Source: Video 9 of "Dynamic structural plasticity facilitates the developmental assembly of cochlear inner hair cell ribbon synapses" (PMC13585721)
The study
The authors film synaptic ribbon precursors (RIBEYE-containing presynaptic scaffolds) in inner hair cells of short-term cultured organs of Corti from early postnatal mice, and ask how the precursors move and change in size during synapse development.

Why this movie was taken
It is a close-up example of precursor behaviour at one synapse, shown as fluorescence without computer-rendered surfaces (Video S8 is the rendered version). Magenta: virally expressed fluorescent RIBEYE, marking ribbon precursors. Cyan: PSD95-HaloTag with a fluorescent ligand, marking the postsynaptic density (PSD). White lines, not explained in the legend, appear to be precursor tracks. Magenta and tracks are absent from the first frame. The figure legend gives P7 plus 1 day in vitro; the exact mouse line, RIBEYE tag and ligand are not stated for this example. Untreated as far as stated. Spinning-disk 3D imaging at 37 °C. The clock (h:min:s) runs from 0:11:05 to 0:39:48. Scale bar 1 µm.

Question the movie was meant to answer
How do the number, size and position of ribbon precursors near a PSD change over time, if at all?

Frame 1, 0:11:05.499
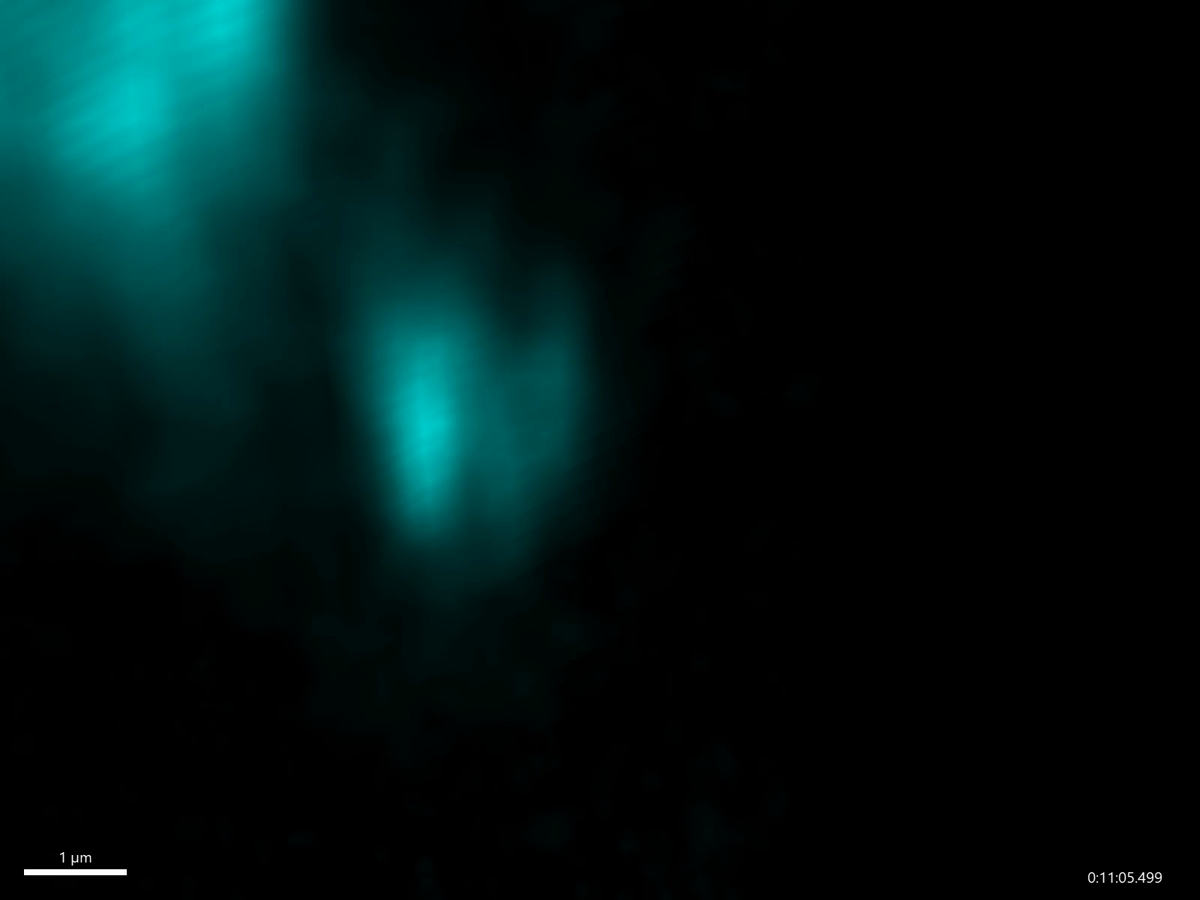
An inner hair cell signals sound to the auditory nerve through ribbon synapses. Inside the hair cell, a RIBEYE-based ribbon holds glutamate-filled vesicles close to the calcium channels of the active zone. Across the cleft, the bouton of a spiral ganglion neuron clusters AMPA receptors over a PSD95 scaffold. At P7 plus one day in culture this cell is still days short of hearing onset, which in mice comes at about P12. Immature contacts often face several small ribbon precursors, and most active zones end up with one large ribbon. The route there is not one-way: in cultured mouse inner hair cells, live tracking recorded precursor fissions about as often as fusions, both depending on microtubules (PMC11042220). The movie therefore asks how precursors near one PSD change in number, size and position.

The postsynaptic side is already assembled: PSD95 is concentrated in a distinct patch, with a weaker patch about 1 µm away that could be a second PSD or another part of the same one. The main patch's length of roughly 2 µm probably includes optical blur along the depth axis, so it overstates the PSD's real size. The large bright mass nearby may be crowded neighbouring PSDs or other ligand-labelled material. RIBEYE is not displayed in this frame, so its absence says nothing about whether precursors are present.

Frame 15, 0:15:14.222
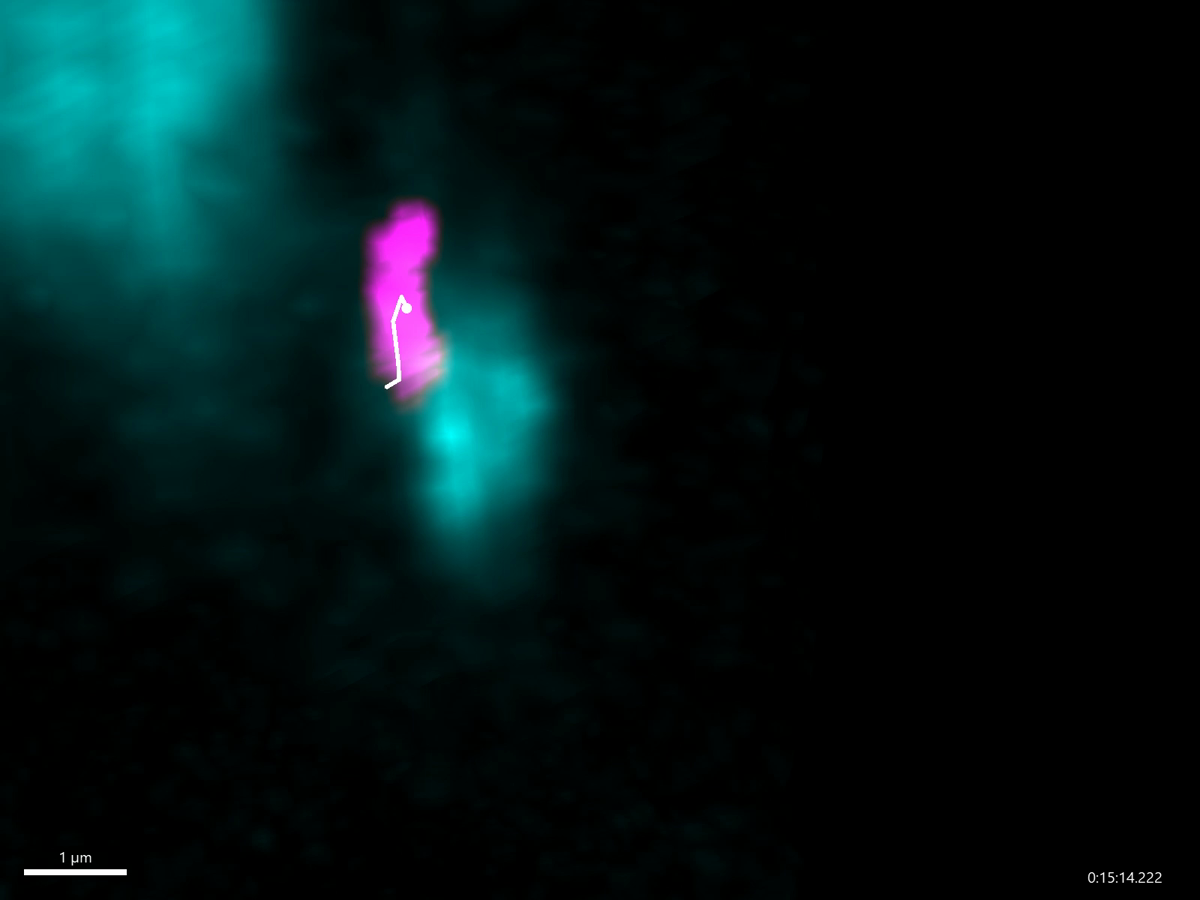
The hair cell has one displayed RIBEYE-positive precursor body beside the PSD, and it stays there while sliding along the contact. RIBEYE appears to be shown only inside the tracked object, since none is visible at the neighbouring labelled mass, so untracked precursors nearby could be hidden. The precursor first lies alongside much of the PSD95 patch. Its tracked centre then shifts about 0.8 µm along the contact, mostly between about 13 and 14.5 min, before stepping back slightly. PSD95 does not follow and shifts slightly the other way, so whole-tissue drift alone does not explain the movement. By the end, only the precursor's lower end touches the PSD.

At roughly 10 nm/s, the net motion is far slower than classical motor runs, but that does not exclude microtubules: microtubule-associated precursors in mouse inner hair cells average only about 5.5 nm/s (PMC11042220). A loose tether at the membrane, intermittently tugged along microtubules, would also fit. The body also narrows, pinches into two lobes, then lengthens again without separating. Two small precursors in close contact or one pliable scaffold could look like this, and blur along depth and the hard display cutoff make shape and size uncertain. Neither fusion nor fission is established. PSD95 remains one closely joined, two-lobed patch, favouring a single PSD.

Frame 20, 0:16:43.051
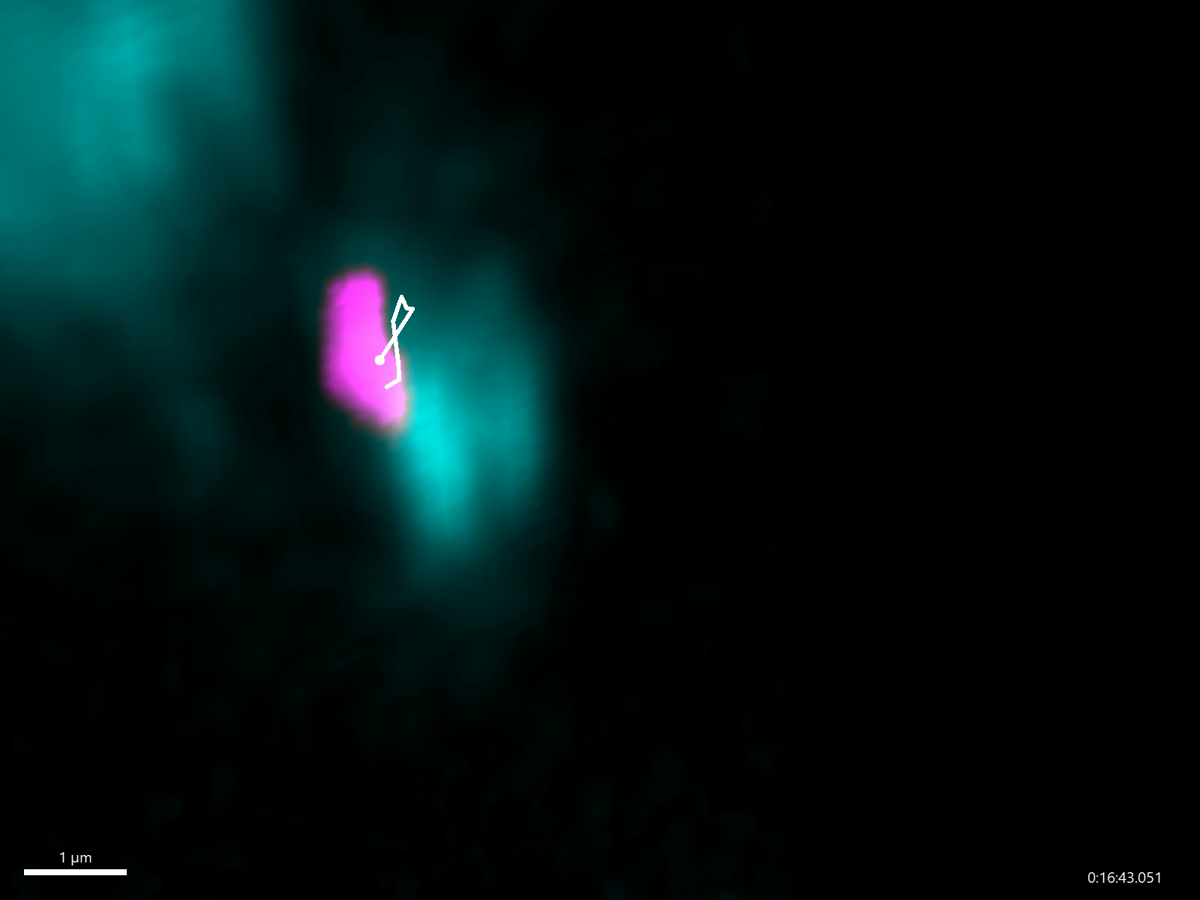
The precursor reverses course and settles back toward the PSD, which argues against steady one-way transport and for wandering within reach of a tether. Its body changes little until about 16 min, then shortens from the far end while the near end overlaps PSD95 slightly more. Its tracked centre then moves back about 0.6 µm, to within about 0.3 µm of where the track began. A new image volume arrives only about every 47 s, each being shown two or three times, so this one-volume step averaged at least about 12 nm/s, similar to the outward slide. Anything quicker within it cannot be seen.

PSD95 shifts the same way by about 0.2 µm, so drift probably supplies roughly a third of the step and the precursor's own movement the rest. The far end moves more than the end beside the PSD, as expected if the near end is held at the presynaptic membrane while the rest swings or is tugged. That anchor is a guess. The body is now shorter and stouter, with no second precursor shown, so reorientation or compaction is likelier than loss of a fragment. The two PSD95 lobes look more distinct, slightly weakening the case for one PSD.

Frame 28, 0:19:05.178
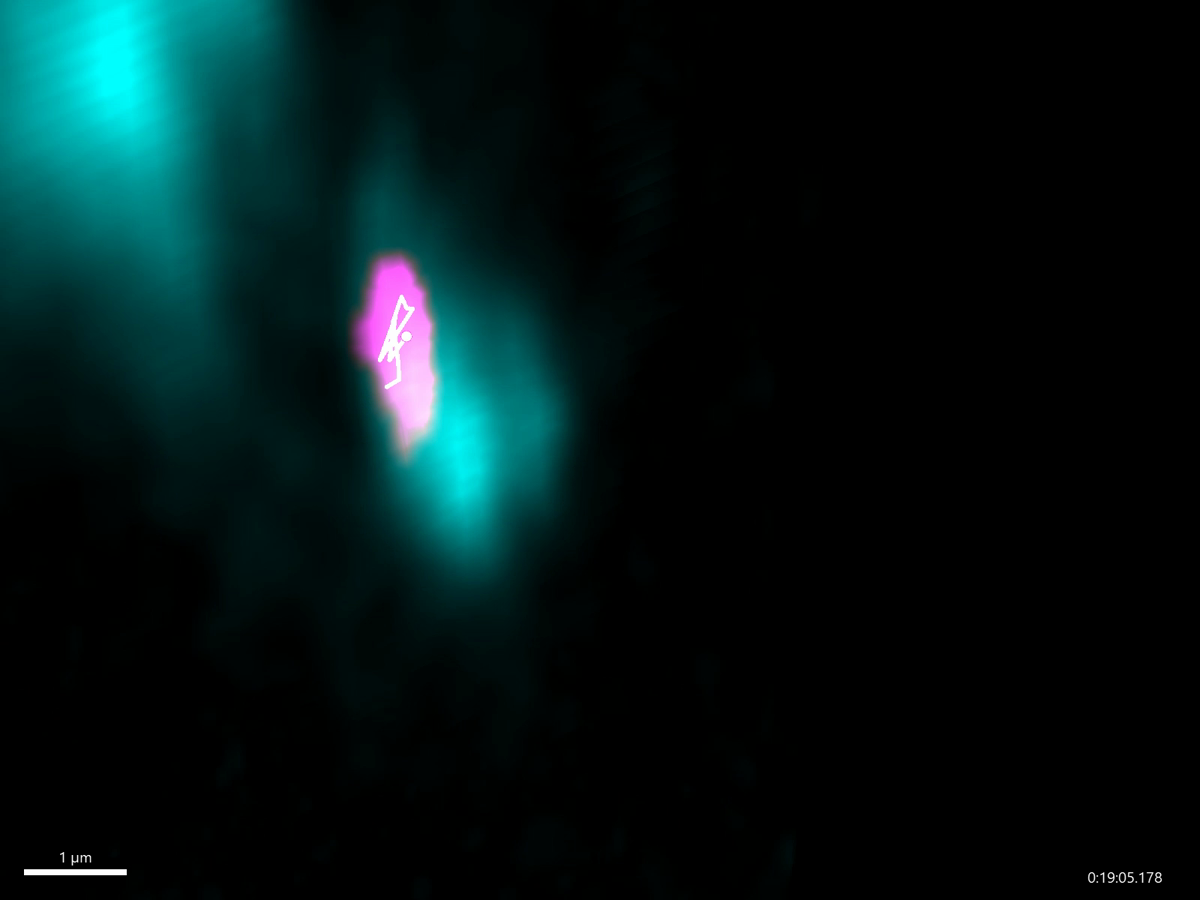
The precursor stays at this contact and jostles back and forth rather than leaving or docking for good. Its tracked centre goes outward about 0.4 µm by 17:36, returns by 18:30, then steps outward again by about 0.3 µm by 19:05, all within the range it had already explored. PSD95 shares roughly half of the first outward step and a smaller part of the return, about 0.2 µm each time, so tissue drift contributes; it does not follow the last outward step, which belongs to the precursor. Repeated reversals like these fit confined motion better than directed transport. In other mouse inner hair cells, confined, non-directional tracks were taken to mark ribbons anchored at the active-zone membrane (PMC11042220). With one volume about every 47 s, faster jostling would go unseen.

The near end now moves as much as the far end, so my earlier idea of a fixed anchor there looks too simple. A flexible or shifting attachment is likelier.

The body lengthens again from about 1.6 to 2 µm, so its earlier shortening was reversible, probably tilting or deformation of one scaffold. No second precursor appears. More of its near half now overlaps PSD95, suggesting closer apposition, although overlap in depth could contribute. PSD95 remains two-lobed.

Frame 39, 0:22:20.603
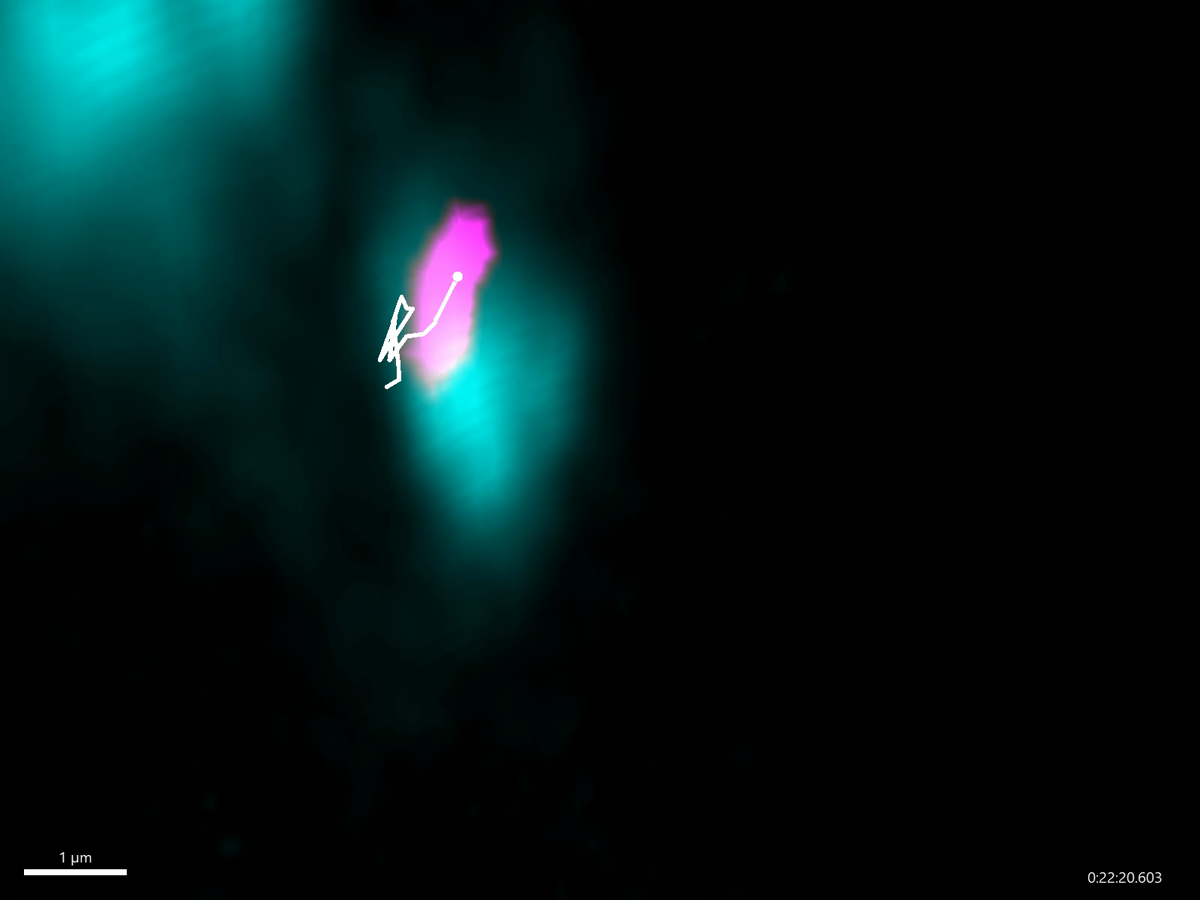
The precursor makes a larger excursion than before, moving round from the flank of the PSD toward its end without losing contact. Its centre creeps sideways by about 0.3 µm until about 21:10, barely moves until 21:45, then steps about 0.5 µm outward by 22:20. PSD95 shifts the same way late on, by roughly 0.3 µm, so tissue or focus drift probably supplies part of that step. The sideways move and a tilt of some 15 to 20° are less easily explained that way.

The precursor now lies about half a micrometre beyond its earlier track, so the confinement range I described was too narrow. A long, flexible tether or shifting microtubule contacts would allow this, but one step does not establish motor transport.

Only the precursor's near end now overlaps PSD95, so its closer apposition was temporary. The near end briefly extends faintly along the PSD at 21:10, then shortens; this may be a display-threshold effect. No second precursor appears, so neither fusion nor fission is supported.

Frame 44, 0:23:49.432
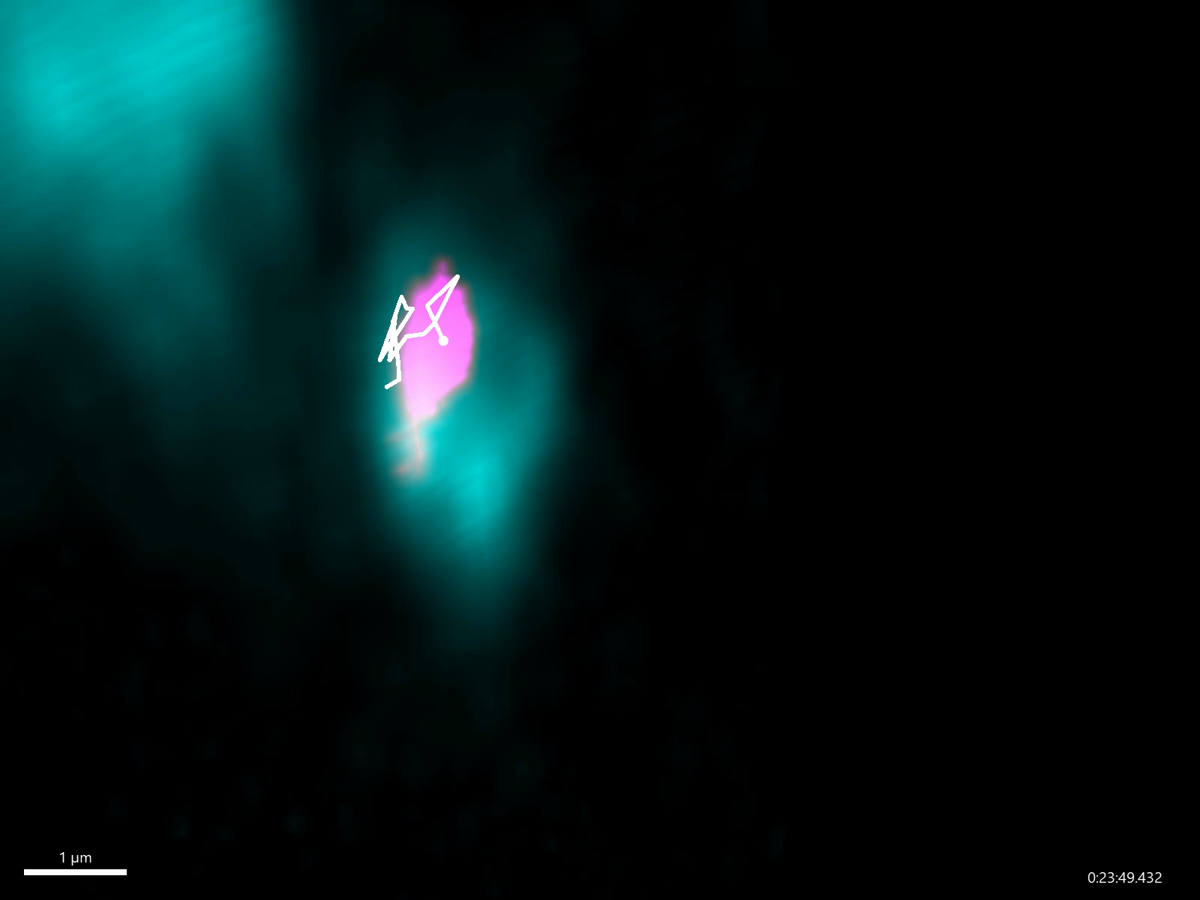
The precursor comes back from its excursion and lies alongside the PSD again, so the outward step at 22:20 did not begin a departure. Its centre moves about 0.4 µm inward by 23:14, then a further 0.4 µm along the contact by 23:49. PSD95 moves about 0.2 µm in a similar direction during the first step and about as far as the precursor during the second. Tissue drift can therefore account for the whole second step and part of the first; only the remainder of the first, and the changing tilt and outline, need the precursor's own movement. The loose, flexible tether still fits, but this return adds little to it.

A dim RIBEYE extension appears along the PSD's flank by 23:14. By 23:49 the main body is shorter and rounder, and the extension is a faint, thin tail joined by a narrow neck. Because a similar one appeared at 21:10, my display-threshold explanation now seems less sufficient. It may be a pliable part of the scaffold or a small second precursor in contact; its continuity gives no proof of fission. PSD95 looks dimmer at its peak and more diffuse, while the neighbouring labelled mass spreads without losing total signal, so blur or a depth shift is likelier than PSD loss.

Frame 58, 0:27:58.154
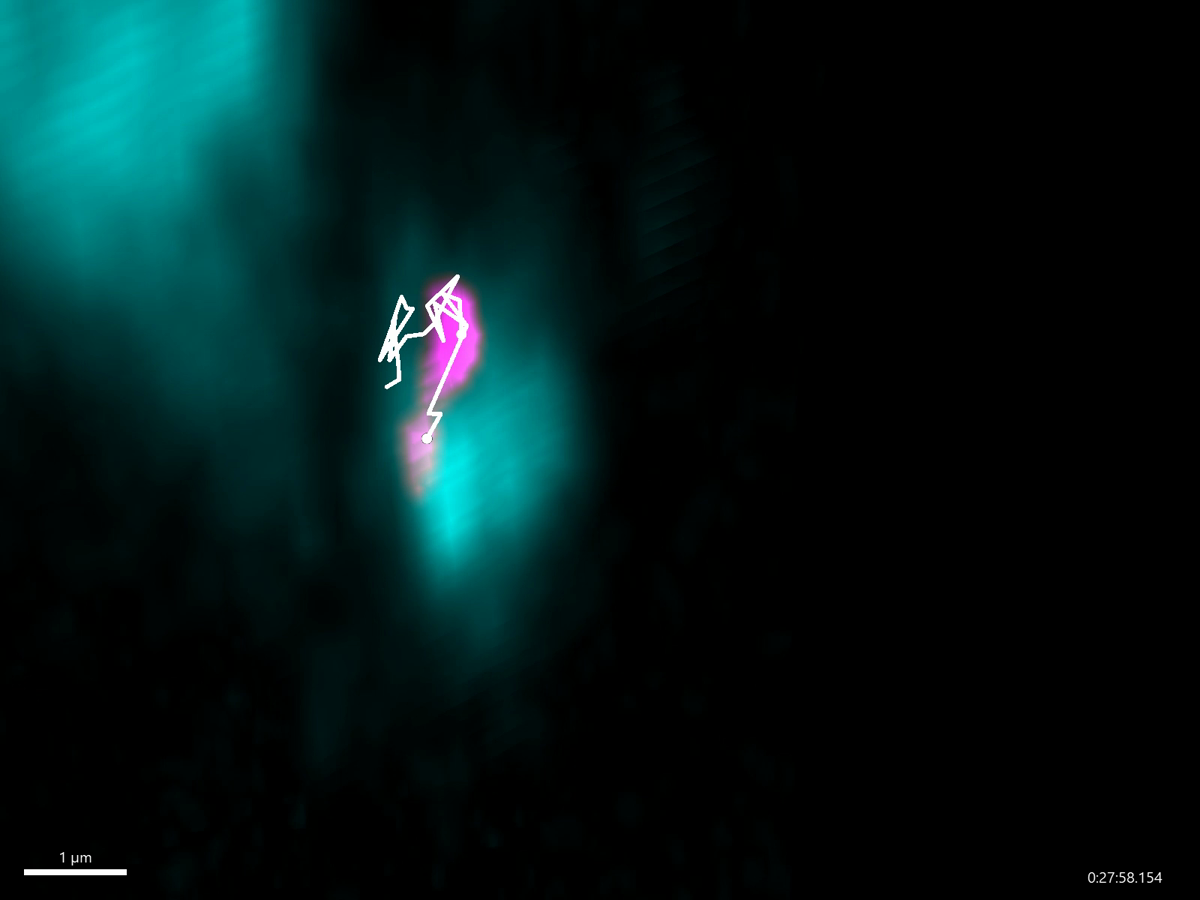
The single RIBEYE body now looks like it is dividing into two precursors, the clearest change in number so far. It first stretches along the contact, from roughly 2.2 µm at 25:36 to 2.8 µm at 26:12, when the track branches. A waist forms by 27:05. By 27:58 a larger body and a smaller, dimmer one are joined, at most, by a faint bridge. In the less saturated companion rendering of this synapse (Video S8), the RIBEYE signal at the waist falls from level with the smaller piece's peak at 26:12 to about two-thirds at 27:05 and two-fifths at 27:58. This stepwise thinning makes a display threshold alone an unlikely cause. The tracked centres stay about 1.1 µm apart meanwhile, so the pieces have not yet travelled away from each other.

Opposing pulls, perhaps from microtubule attachments and the active zone, could stretch and pinch a pliable scaffold. Equally, two precursors already in contact could be becoming resolvable as they tilt, because the axis of the split runs roughly along the blurred axis of the images. The recurring tail was probably the forerunner of the smaller piece.

The smaller piece lies against the PSD's flank, whereas the larger sits mostly beyond its brightest region. PSD95 shows no matching division. Its fluctuating lobes still leave one broad patch.

